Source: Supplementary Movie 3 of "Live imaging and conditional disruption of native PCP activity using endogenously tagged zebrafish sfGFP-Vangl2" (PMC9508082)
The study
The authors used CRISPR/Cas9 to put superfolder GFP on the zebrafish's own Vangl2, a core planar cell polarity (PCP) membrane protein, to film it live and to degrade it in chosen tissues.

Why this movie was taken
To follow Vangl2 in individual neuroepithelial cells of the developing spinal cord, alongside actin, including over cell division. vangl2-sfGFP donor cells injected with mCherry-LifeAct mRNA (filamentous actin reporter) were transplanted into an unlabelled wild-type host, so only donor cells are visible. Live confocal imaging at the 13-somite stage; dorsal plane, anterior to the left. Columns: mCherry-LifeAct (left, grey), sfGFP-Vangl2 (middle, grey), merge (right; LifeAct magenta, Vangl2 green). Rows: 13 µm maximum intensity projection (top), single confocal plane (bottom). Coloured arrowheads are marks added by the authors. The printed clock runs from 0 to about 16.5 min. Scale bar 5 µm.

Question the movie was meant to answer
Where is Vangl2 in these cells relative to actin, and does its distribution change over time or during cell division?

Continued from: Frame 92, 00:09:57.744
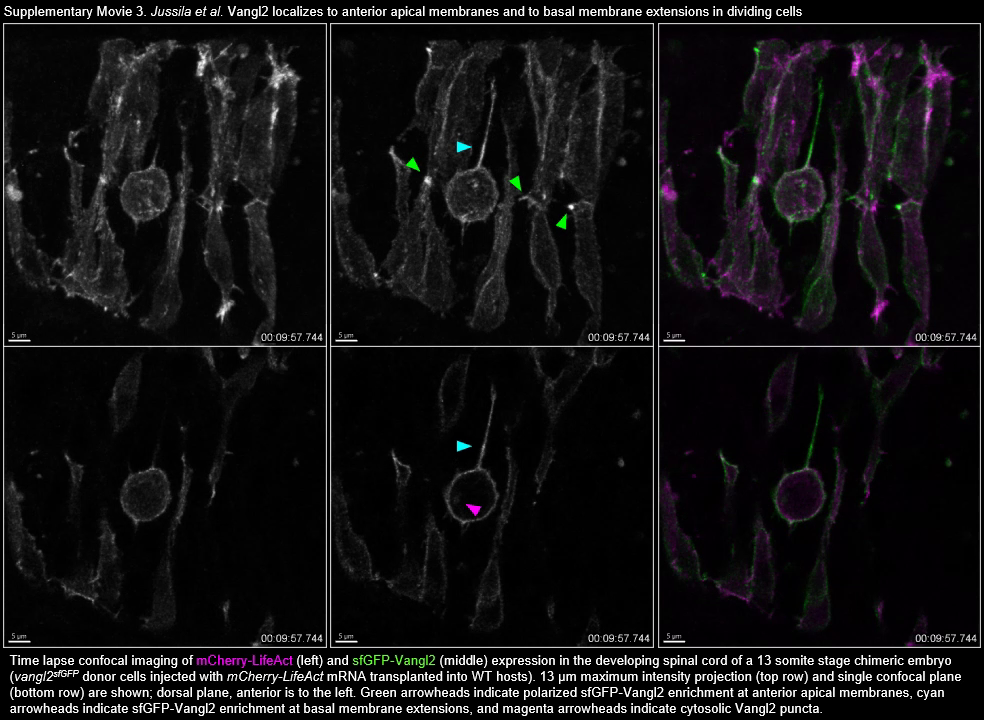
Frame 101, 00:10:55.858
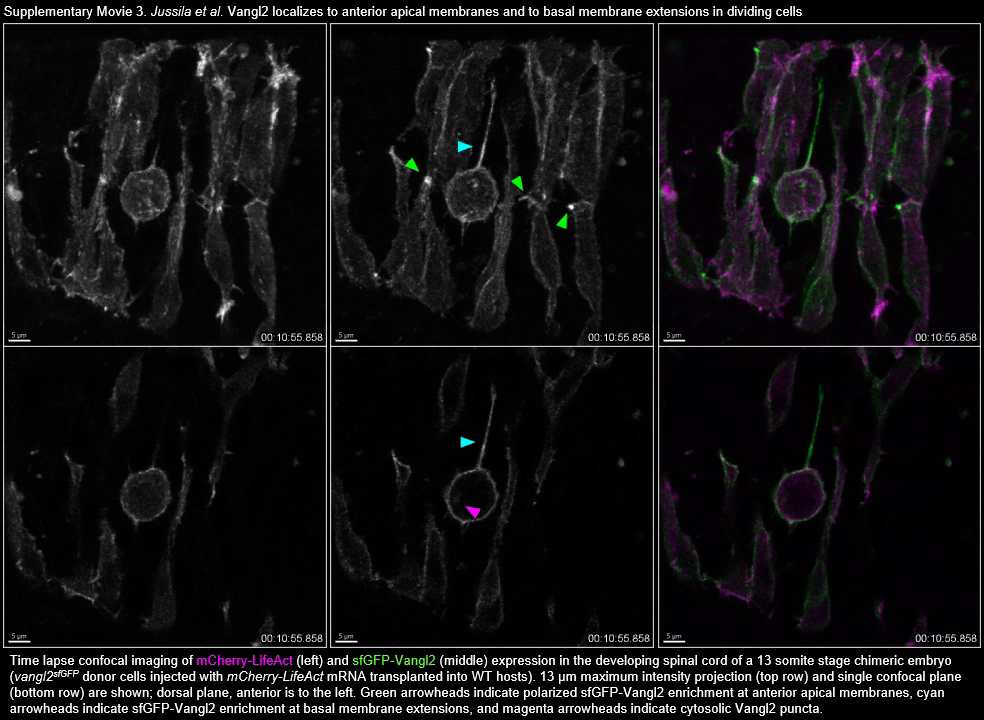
Neither the rounded midline cell nor its neighbours visibly changes over this interval. The cell keeps its circular outline, Vangl2-lined basal process and faint internal puncta with no furrow, and Vangl2 remains at all three anterior apical sites.

This is not evidence of a pause in mitosis or of stable polarity. Even the actin tufts and midline spikes, which were rebuilt at every earlier update, are identical, so the same stack is almost certainly still being held; only the authors' marks drift slightly.

The puncta are therefore still known from a single time point. Endocytic vesicles and secretory carriers usually move within seconds, so their apparent stillness cannot separate those sources or show whether Vangl2 is leaving the surface or arriving there. The next new stack can test whether the puncta persist, and whether the cell elongates or furrows as anaphase and cytokinesis would require.

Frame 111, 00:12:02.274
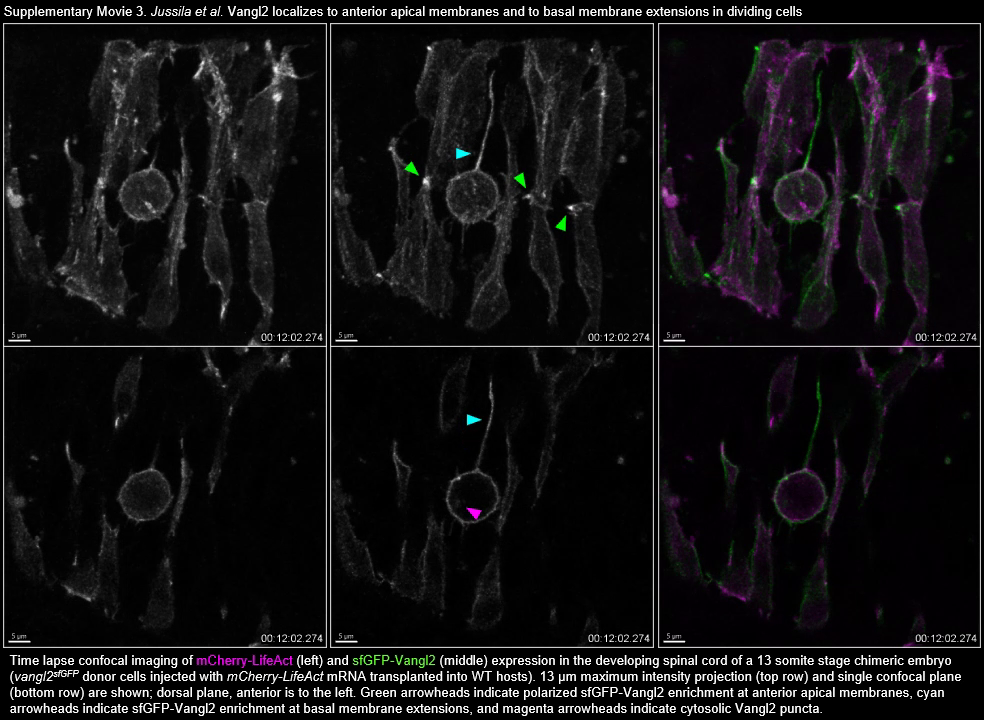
The midline cell is now fully rounded, nearly as wide as it is long, with its basal process extended and no elongation or furrow. This fits a metaphase-like stage before anaphase, although chromosomes are unlabelled. A short LifeAct bar seen only in projection is probably cortical, above or below the single plane. Fine Vangl2-positive spikes and a thin thread still extend from the pole opposite the basal process, where LifeAct marks only small bumps, so rounding has left thin membrane attachments at both ends.

The basal process is thinner and now gently bent, with a kink farther out. A tether under strong tension should be straight, so it may be partly slack or deflected by neighbours. Vangl2 lines it continuously with little LifeAct. Faint internal Vangl2 signal remains in this new stack, on the same side of the cell as before, but a one-minute gap prevents tracking individual puncta or telling internalisation from delivery.

In neighbours, the middle posterior cell's actin tuft collapses again to a narrow tip, suggesting repeated basal protrusion and withdrawal. Vangl2 persists at all three anterior apical sites, spreading from a spot to a short band at the most posterior, perhaps as that contact changes shape.

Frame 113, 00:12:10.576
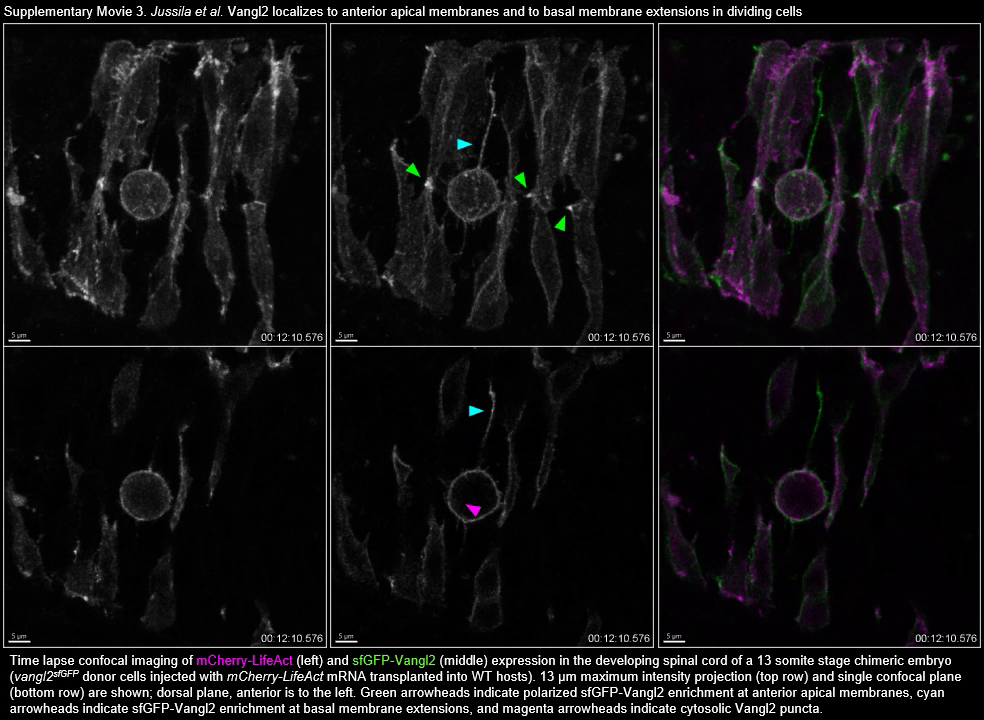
The midline cell stays round and tethered through another actin update, with no elongation or furrow, so if it is mitotic it has not visibly entered anaphase. The LifeAct bar on its body is replaced by small, thin arcs, so its cortical actin is still being rebuilt while cell shape holds.

Vangl2 along the basal process has become uneven, with beads farther out and the bright stretch near the neck gone. The process almost disappears near the neck in the single plane but stays continuous in projection, so part of that fading is the process leaving the focal plane; the projected signal near the neck has also more than halved, so some of the loss is real. Local membrane swellings, Vangl2 clusters or moving carriers could make the beads; only a membrane marker would separate them. The internal Vangl2 patch is weaker than a minute ago. At the opposite end, a fine Vangl2-positive thread now curves toward the broad anterior cell.

Among neighbours, Vangl2 loosens slightly at the most anterior apical site and returns from a band to a spot at the most posterior. The middle contact's LifeAct spikes draw into a compact cluster. Polarity again outlasts local rearrangement.

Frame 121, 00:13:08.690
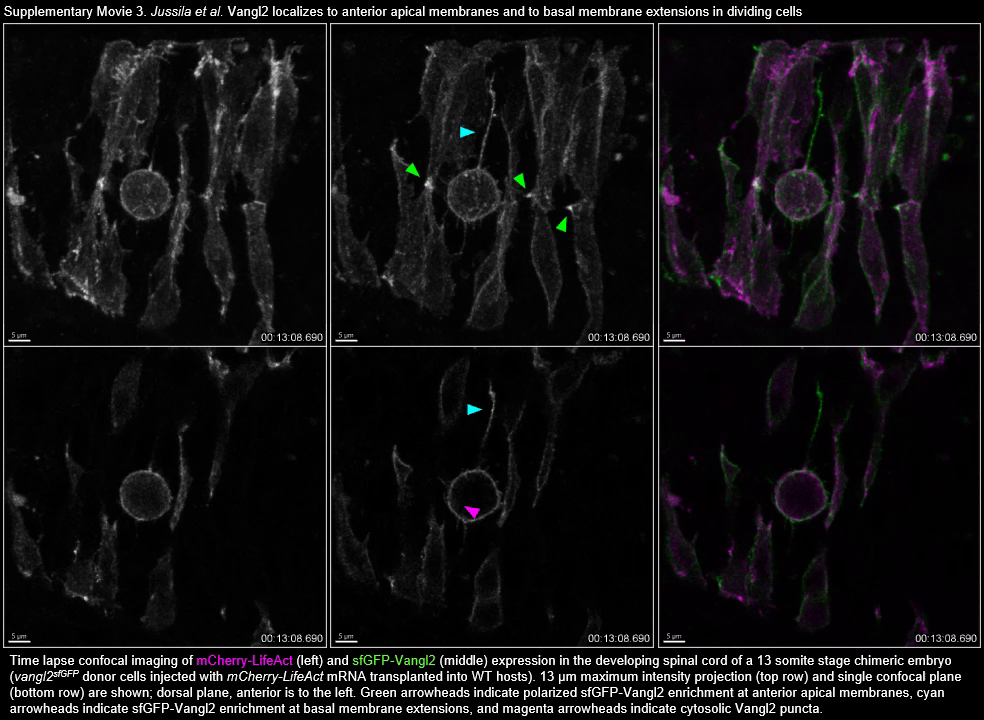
The rounded midline cell and its neighbours show no visible change. The cell keeps its circular outline, Vangl2-rich rim, beaded basal process and the fine thread at its opposite end, while Vangl2 stays at all three anterior apical sites.

Midline and basal actin, rebuilt at every real update, is also identical, so this is the same held stack and not evidence of a mitotic pause or of stable polarity. The Vangl2 beads on the basal process are therefore known from one time point. If they are moving carriers, they should have shifted by the next new stack; if they are membrane swellings or anchored clusters, some may remain in place, although a gap of about a minute makes matching individual beads uncertain.

The cell has now been round or nearly round, without a furrow, in every distinct stack since about 8:51. That fits a cell held before anaphase, but chromosomes are unlabelled, so the stage remains a guess.

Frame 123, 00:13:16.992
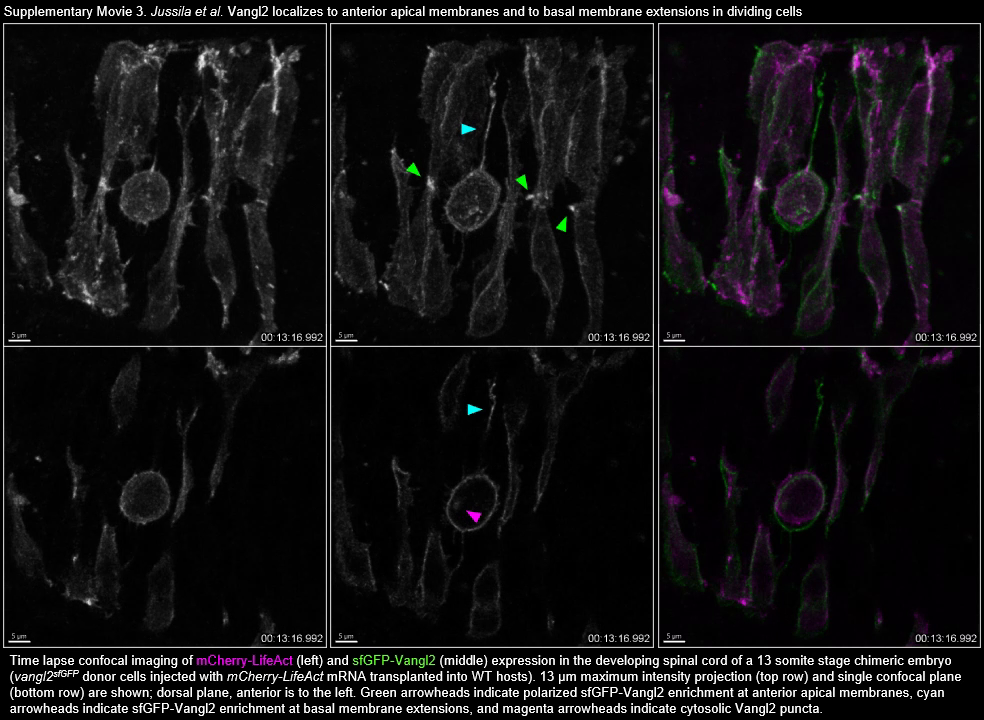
The midline cell has probably begun anaphase elongation: its Vangl2 outline is now a tilted oval, about 1.3 times longer than wide and longest roughly along the midline-crossing axis, with no furrow yet. LifeAct still shows a near-circle, with the Vangl2-positive membrane bulging beyond it on the side opposite the basal process. If the channels were acquired one after the other, the cell may have stretched between them, making this a fast change; membrane lifting off the actin cortex could look similar. In zebrafish neural rod, divisions along this axis often place daughters on both sides of the midline [PMC2791883].

Internal Vangl2 has brightened. The projection shows a cluster of bright puncta, some of which could lie at the surface, but in the single plane too a patch well inside the rim is clearly brighter than a minute ago. Internalisation, delivery or an organelle moving into this plane could each explain that. The basal process persists with a wavier distal end, consistent with slack, and its beads cannot be matched individually.

Vangl2 remains at all three anterior apical sites while LifeAct thins along the broad anterior cell's basal edge and the next cell posteriorly grows spikes near the midline.

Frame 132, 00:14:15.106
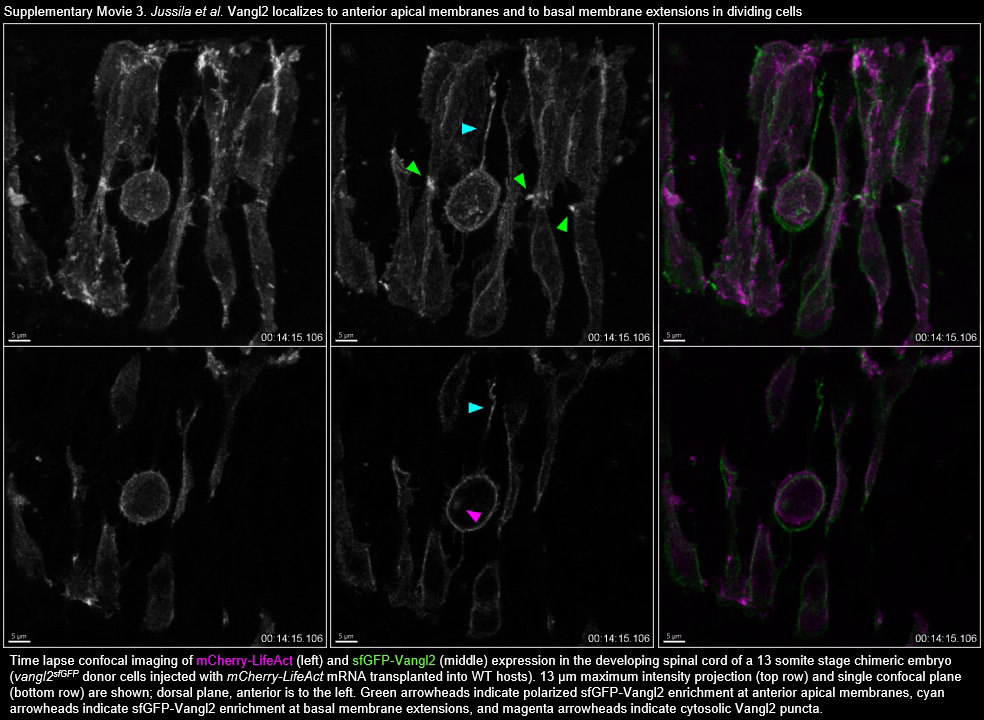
Neither the midline cell nor its neighbours visibly changes. The Vangl2 outline stays a tilted oval around a near-circular LifeAct outline, with no furrow, and Vangl2 remains at all three anterior apical sites. Midline spikes and basal actin, rebuilt at every real update, are also identical, so this is the same held stack. It shows neither a pause in division nor lasting polarity.

The mismatch between membrane and actin therefore still rests on one time point, and anaphase remains a guess. The next new stack can separate the two explanations. If the cell was stretching between channel acquisitions, both markers should now be elongated, probably with a furrow as actomyosin gathers at the equator; in other animal cells, furrowing follows anaphase within minutes. If the membrane had lifted off its actin cortex as a bleb, LifeAct should refill beneath the bulge, or the bulge should retract. The internal Vangl2 puncta and basal-process beads likewise cannot be followed here.

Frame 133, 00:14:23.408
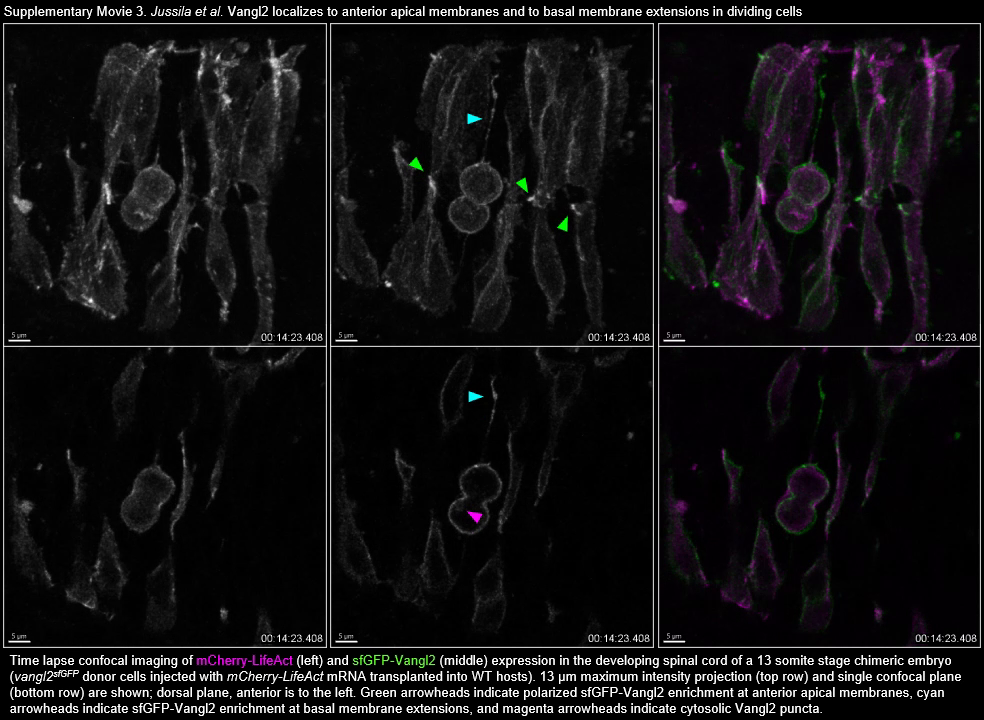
The midline cell is in cytokinesis, confirming that its rounding was mitotic. A furrow has formed across its long axis, making two roughly equal lobes separated mainly along the midline-crossing direction. Vangl2 outlines two nearly complete spheres, while LifeAct still shows only a shallow waist. Both now show elongation, so the earlier mismatch is better explained by LifeAct being recorded before Vangl2 in each stack than by a bleb. Furrowing must then be fast, progressing within one stack, probably driven by an actomyosin ring.

Vangl2 lines both lobes without an obvious anterior bias. The basal process persists on one daughter, weaker near its neck, and a fine thread remains on the other, so inheritance of the Vangl2-rich process looks unequal. The projected Vangl2 cluster has dispersed, but in the single plane an internal patch remains in the daughter without the process, on the side facing the furrow; because the two daughters are cut at different depths, the other may hold some too.

Among neighbours, anterior apical Vangl2 persists at all three sites; at the most anterior it stretches into a streak as LifeAct sharpens into a bar, probably as that contact changes shape.

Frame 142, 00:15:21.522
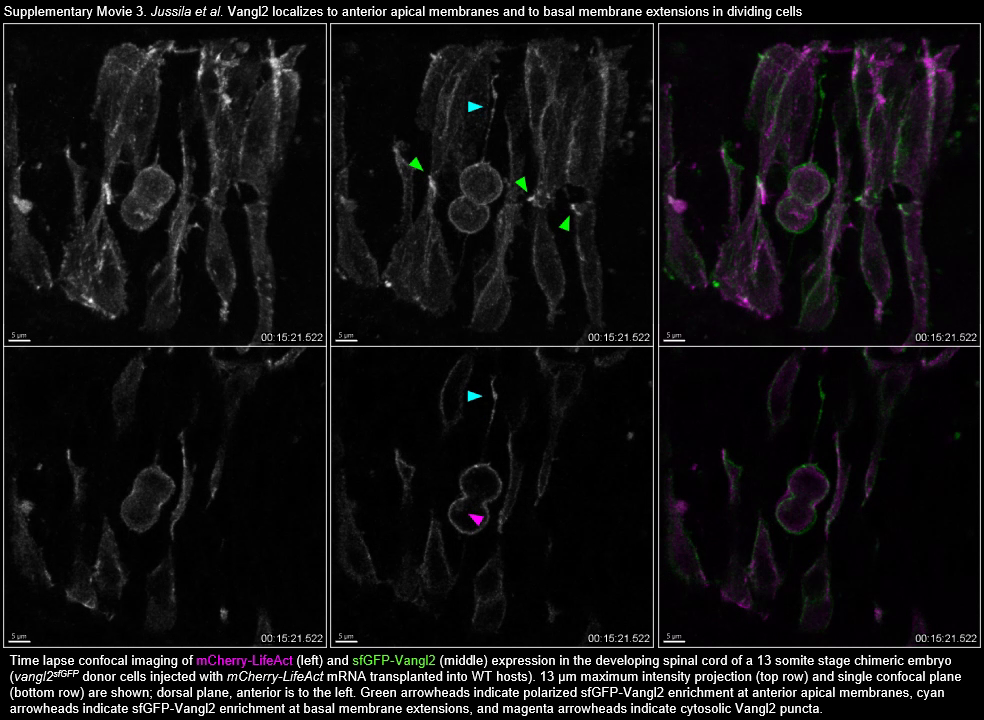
Neither the dividing cell nor its neighbours visibly changes. The daughters keep the same partly closed furrow, deep in Vangl2 and shallow in LifeAct, and Vangl2 stays at all three anterior apical sites. A real minute of cytokinesis should have narrowed the waist and brought LifeAct up to the shape Vangl2 already shows, so this is the same held stack, not a stalled furrow or evidence of stable polarity.

One feature deserves a second look: in projection, LifeAct forms a short bright band near the waist, on the daughter farther from the basal process, but this is missing from the single plane. It could be part of the contractile ring or other furrow cortex above or below that plane, although myosin is unlabelled.

Furrow completion, the basal process's fate and any return of anterior Vangl2 in the daughters therefore remain untested. In other neural keel work, daughters regain polarity only after division as they reintegrate, so this movie may end too early to show it.

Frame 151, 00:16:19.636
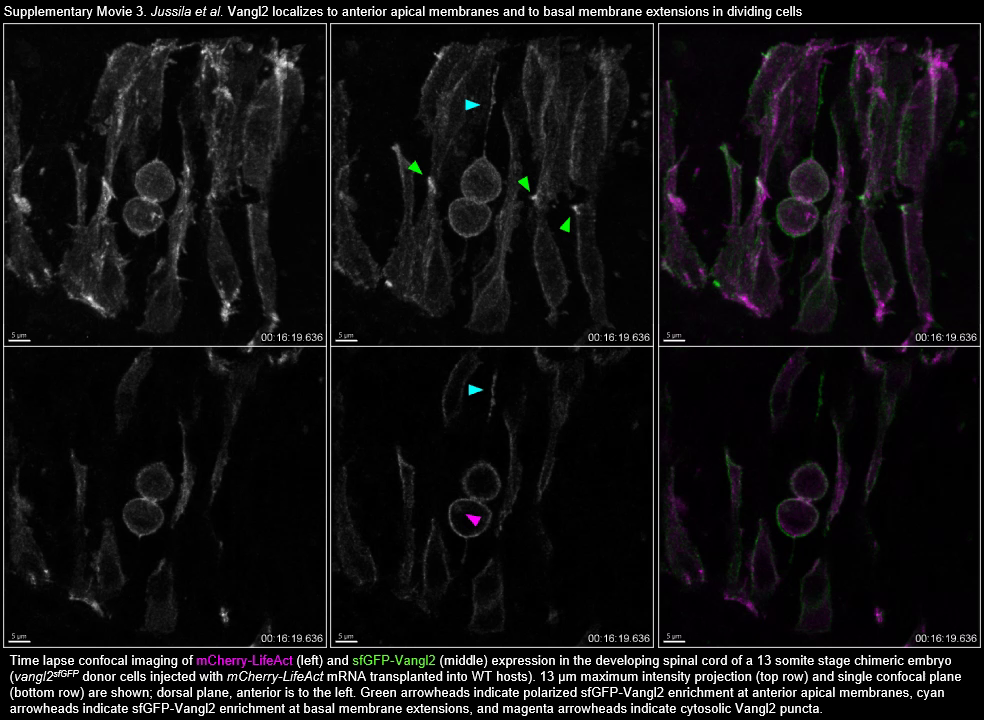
Cytokinesis has nearly separated the daughters: LifeAct now outlines two round cells meeting at a narrow contact, catching up with the shape Vangl2 already showed. This supports sequential channel recording and fast ingression within about one stack. Abscission can't be judged, because a thin midbody bridge would be hard to resolve.

The LifeAct band near the waist has become a small, off-centre cluster in the daughter farther from the basal process. A contractile ring should have shrunk toward the contact between the daughters, so a cortical patch now seems as likely.

Vangl2 surrounds both daughters without a clear anterior bias. One daughter draws to a point at the Vangl2-lined basal process, which looks broken in the single plane but continues in projection; the other keeps its fine thread, so unequal inheritance persists.

Among neighbours, actin brightens at the basal tips of the two posterior marked cells, while anterior apical Vangl2 persists at all three sites. Whether the daughters regain this polarity remains unseen.

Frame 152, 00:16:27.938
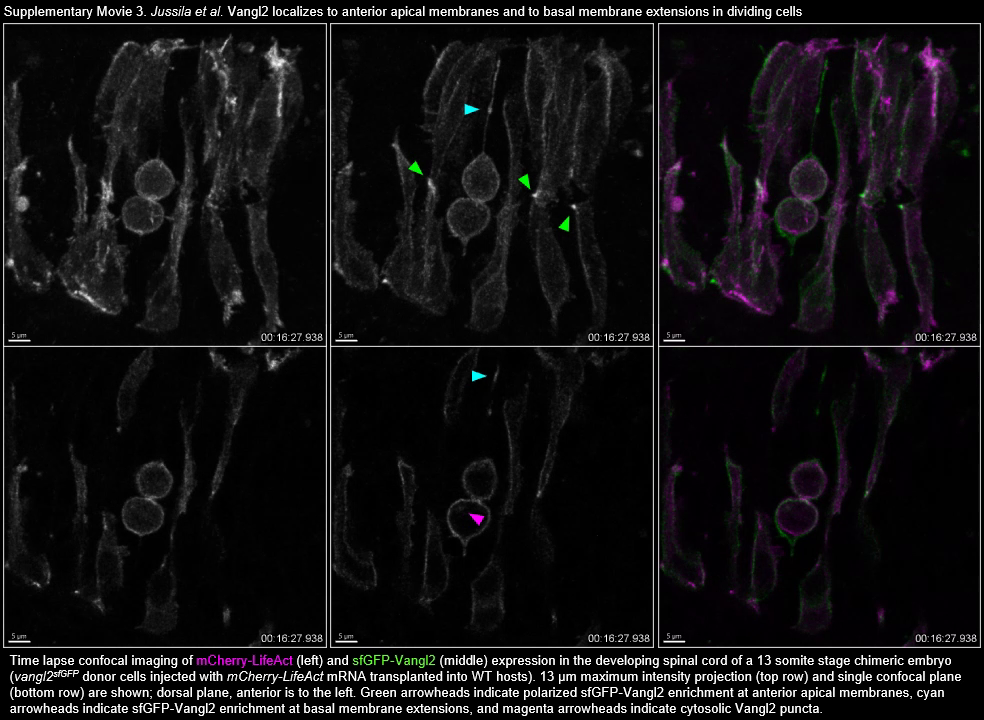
The daughters are becoming more alike in shape: the one without the inherited basal process now draws out a broad-based, Vangl2-rich tip at its far pole, where there was only a fine thread. In zebrafish neural keel, midline-crossing divisions often give each daughter a process toward its own side, so this is probably the start of a new basal extension, and the unequal inheritance I described may be temporary. The thread itself looks shorter, however, so membrane pulled in as it retracts could also widen its base. LifeAct barely marks the tip, either because actin is sparse there or because it was imaged first.

Vangl2 shows no clear anterior bias in either daughter. The inherited process persists, though thin and uneven. LifeAct's cluster in the second daughter thins into short strands, further weakening a contractile-ring reading.

The middle posterior neighbour's basal actin splays into a comb while the most posterior one's tip dims; anterior apical Vangl2 persists at all three sites.

